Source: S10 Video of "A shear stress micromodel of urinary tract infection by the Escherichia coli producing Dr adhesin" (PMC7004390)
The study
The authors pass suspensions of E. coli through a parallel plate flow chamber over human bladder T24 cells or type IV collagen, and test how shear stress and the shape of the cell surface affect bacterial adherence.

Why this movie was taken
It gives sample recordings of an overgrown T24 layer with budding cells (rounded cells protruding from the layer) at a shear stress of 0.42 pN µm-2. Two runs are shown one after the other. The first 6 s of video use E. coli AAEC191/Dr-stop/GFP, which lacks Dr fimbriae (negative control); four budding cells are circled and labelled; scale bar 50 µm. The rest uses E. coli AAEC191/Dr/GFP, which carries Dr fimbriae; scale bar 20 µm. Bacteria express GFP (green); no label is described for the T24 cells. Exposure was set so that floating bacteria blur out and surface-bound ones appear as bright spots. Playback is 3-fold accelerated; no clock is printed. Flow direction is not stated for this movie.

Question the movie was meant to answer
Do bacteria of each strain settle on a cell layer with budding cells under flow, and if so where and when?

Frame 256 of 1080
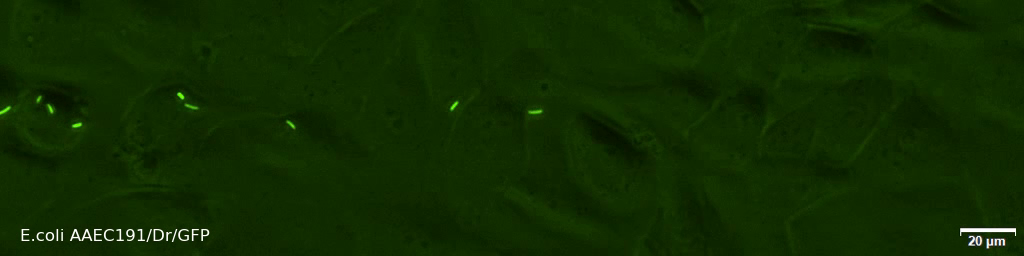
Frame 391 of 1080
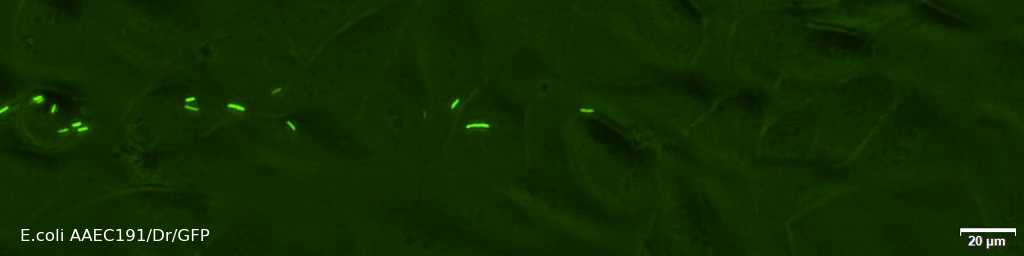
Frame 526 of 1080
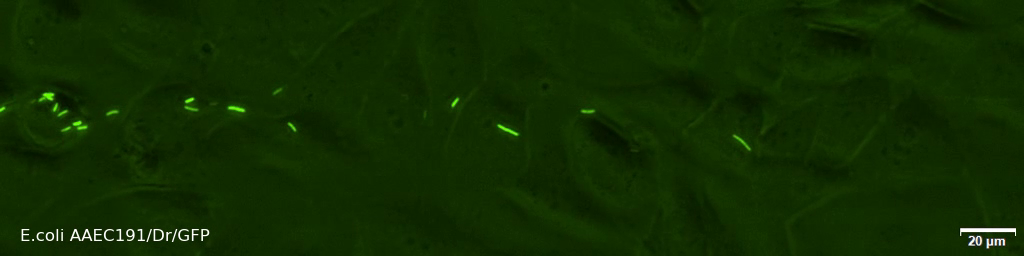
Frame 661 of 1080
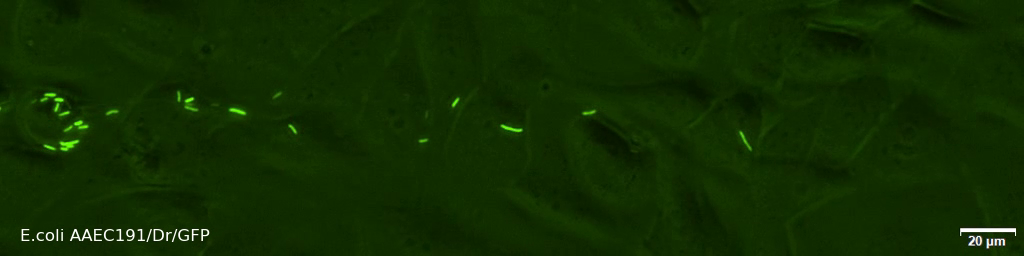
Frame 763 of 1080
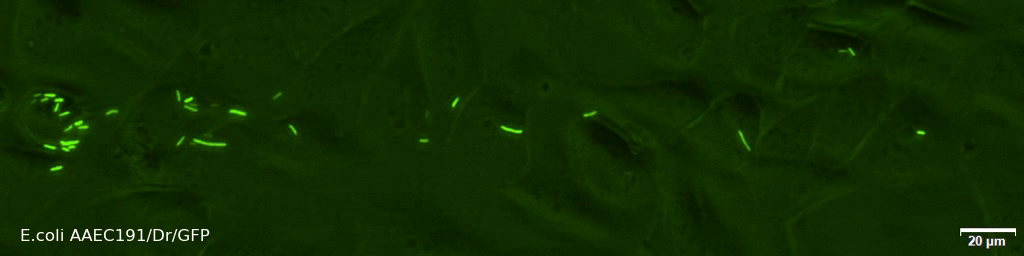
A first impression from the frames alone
Rods bound upstream of the budding cell retreat against the inferred flow, slowly and twice. Seen: a rod resting against the upstream edge shows about 4 µm of its length at frame 185. The visible part shortens through frames 308, 462, 554 and 585, and is nearly gone by frame 661. Its tip recedes roughly 3 µm in about 90 s, some 2 µm/min. The rod first caught on the flank of the same cell moves hardly at all along the flow axis in that time, so stage drift is not the cause. A second rod there is most exposed at frame 954 and then retreats about 1 µm by frame 1078, at a similar pace. The notes only record the first one landing. Inference: drag cannot pull a bound rod upstream. A host cell surface carrying its bound bacteria could, through cortical flow, membrane retraction or upstream cell movement; slow membrane and cortical flows of micrometres per minute are known in other cells. A rod pivoting about a point outside the field could also shorten this way, although the tip keeps nearly the same height while receding. If host transport is confirmed, the epithelial cell is moving attached bacteria, which the paper's passive picture does not include.

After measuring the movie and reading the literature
Withdrawing host cell edge carries bacteria upstream
Two bacteria stuck beside a rounded bladder cell creep slowly against the flow, and for the one that could be compared, the edge of a neighbouring human cell pulls back beside it at about the same speed and is probably carrying it.

What is missing comes first: no frame shows the whole rod with the whole neighbouring cell, and no label, inhibitor, flow reversal or uncropped movie is available. The cause is therefore inferred from one host edge and one comparable rod.

The movement itself is real. Two of two rods at this margin recede upstream. Rod 1's tip moves about 9 px (3.2 µm) between frames 221 and 621, at a mean of about 2.1 µm/min if the caption's six seconds sets the clock. Rod 2 recedes at about 2.6 µm/min after frame 961. Flow is left to right in Fig 6A.

Rod 1 is not pivoting: angle and tip height hold up to frame 541. The stage is not drifting: three of four background boxes stay still in x. The fourth shifts 2.1 px upstream, which points to local monolayer movement.

Rod 1 is probably not on the budding cell. That cell's lower margin moves slightly the other way while rod 1 retreats. A faint host ridge beside the rod moves with it: slopes are -3.14 and -3.23 px per 100 frames in 461-631, the gap stays at 11.3-12.1 px, and the detrended correlation is 0.75. S5 Fig, the uncropped still, shows a second bulging T24 cell just outside the movie's border, with bacteria on its downstream edge. I infer that this edge is the ridge.

Several results go against this reading. The speeds disagree early (rod -1.41, ridge -0.63 in 221-341). Two of four ridge trackers did not follow the edge, and coarse block flow missed it. Rod 2 has no paired ridge, and during its retreat the budding cell's margin also moves upstream, at under half its rate. Three of the other settled tracks also move upstream at about -1 px per 100 frames, unexplained. A rod still lies at the left border of Fig 6A at 8 min.

In other movies the pairing was testable in none of five. Settled spots creep on T24 in two of two movies measured (median 0.15-0.26 µm/min) and little on collagen in one (0.013), with differing scale and shear.

The nearest opened paper, on HPV moving along cell protrusions at 2.2 µm/min, makes host transport of bound cargo a known kind. What is left is one Dr-bound bacterium moving upstream under shear with a cell edge. Edge withdrawal and surface flow cannot be separated here.

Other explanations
Retrograde or cortical flow carrying the rod over the host surface, alone or added to edge motion: about 0.14. For: published flow is 1-5 µm/min; rod and ridge rates differ in frames 221-341. Against: the visible edge moves as far as the rod afterwards. Not separable without a label.

Budding cell itself moving upstream: about 0.05. For: its lower margin moves upstream at -1.21 px per 100 frames during rod 2's retreat. Against: it moves the opposite way (+0.64) during rod 1's.

Pivot about a point outside the field: about 0.02. Against: constant angle and tip height; not tested for rod 2.

Stage drift: under 0.01. Against: 3 of 4 boxes still in x.

Bleaching or defocus: about 0.01. Against: the rod body stays about 220-250 grey levels while its edge translates.

Bacterial motility: about 0.02. Against: median of 39 settled tracks is +0.39 px per 100 frames. For, or unexplained: 6 of 39 are below -0.3, including rod 1 and three others at -0.98 to -1.27, which may be pivoting or host motion.

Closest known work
Nearest: PMC2518865 (opened, passages). HPV-16 bound to filopodia and retraction fibres of HeLa cells moves towards the cell body at 2.2 ± 0.8 µm/min by actin retrograde flow. Same: surface-bound cargo moved by the host at a similar speed. Differs: virus, labelled actin, inhibitors, no applied flow. Left as new: one Dr-bound bacterium moving upstream under shear with a monolayer cell edge.

PMC5299216 (opened, passages): beads on fibroblast lamellipodia move rearward with actin at about 46 nm/s (2.8 µm/min). Same: passive cargo. Differs: beads, no shear flow.

PMC10117878 (opened, passages): uropathogenic E. coli tracked on kidney cells under flow as unbound, rolling or bound. Same: single bacteria under shear. Differs: no upstream host transport in passages read.

PMC3791455 (not opened, abstract): macrophage protrusions lift surface-bound E. coli. Differs: phagocytes.

PMC5398735 (not opened, abstract opening): Shigella capture by filopodia. Differs: invasive pathogen.

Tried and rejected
Rejected by measurement for rod 1: pivot, stage drift, bleaching, upstream movement of the budding cell. For rod 2 only its recession was measured. Ridge trackers at rows 91-94 and 112-116 did not stay on the moving edge; rows 97-101 jumped briefly near frame 381. Block flow was too coarse near the edge. S8 is weak support for spontaneous monolayer motion: residual block motion reaches 2.1 px at the 99th percentile, but its caption says medium was moved back and forth, which could itself cause that. Collagen versus T24 differs in pixel scale and shear schedule, track merging was not checked by eye, and panel medians were subtracted; in S1 at 0.58 the upper tails (99th 5.7 µm/min) may include tracking errors. S11 was only viewed.

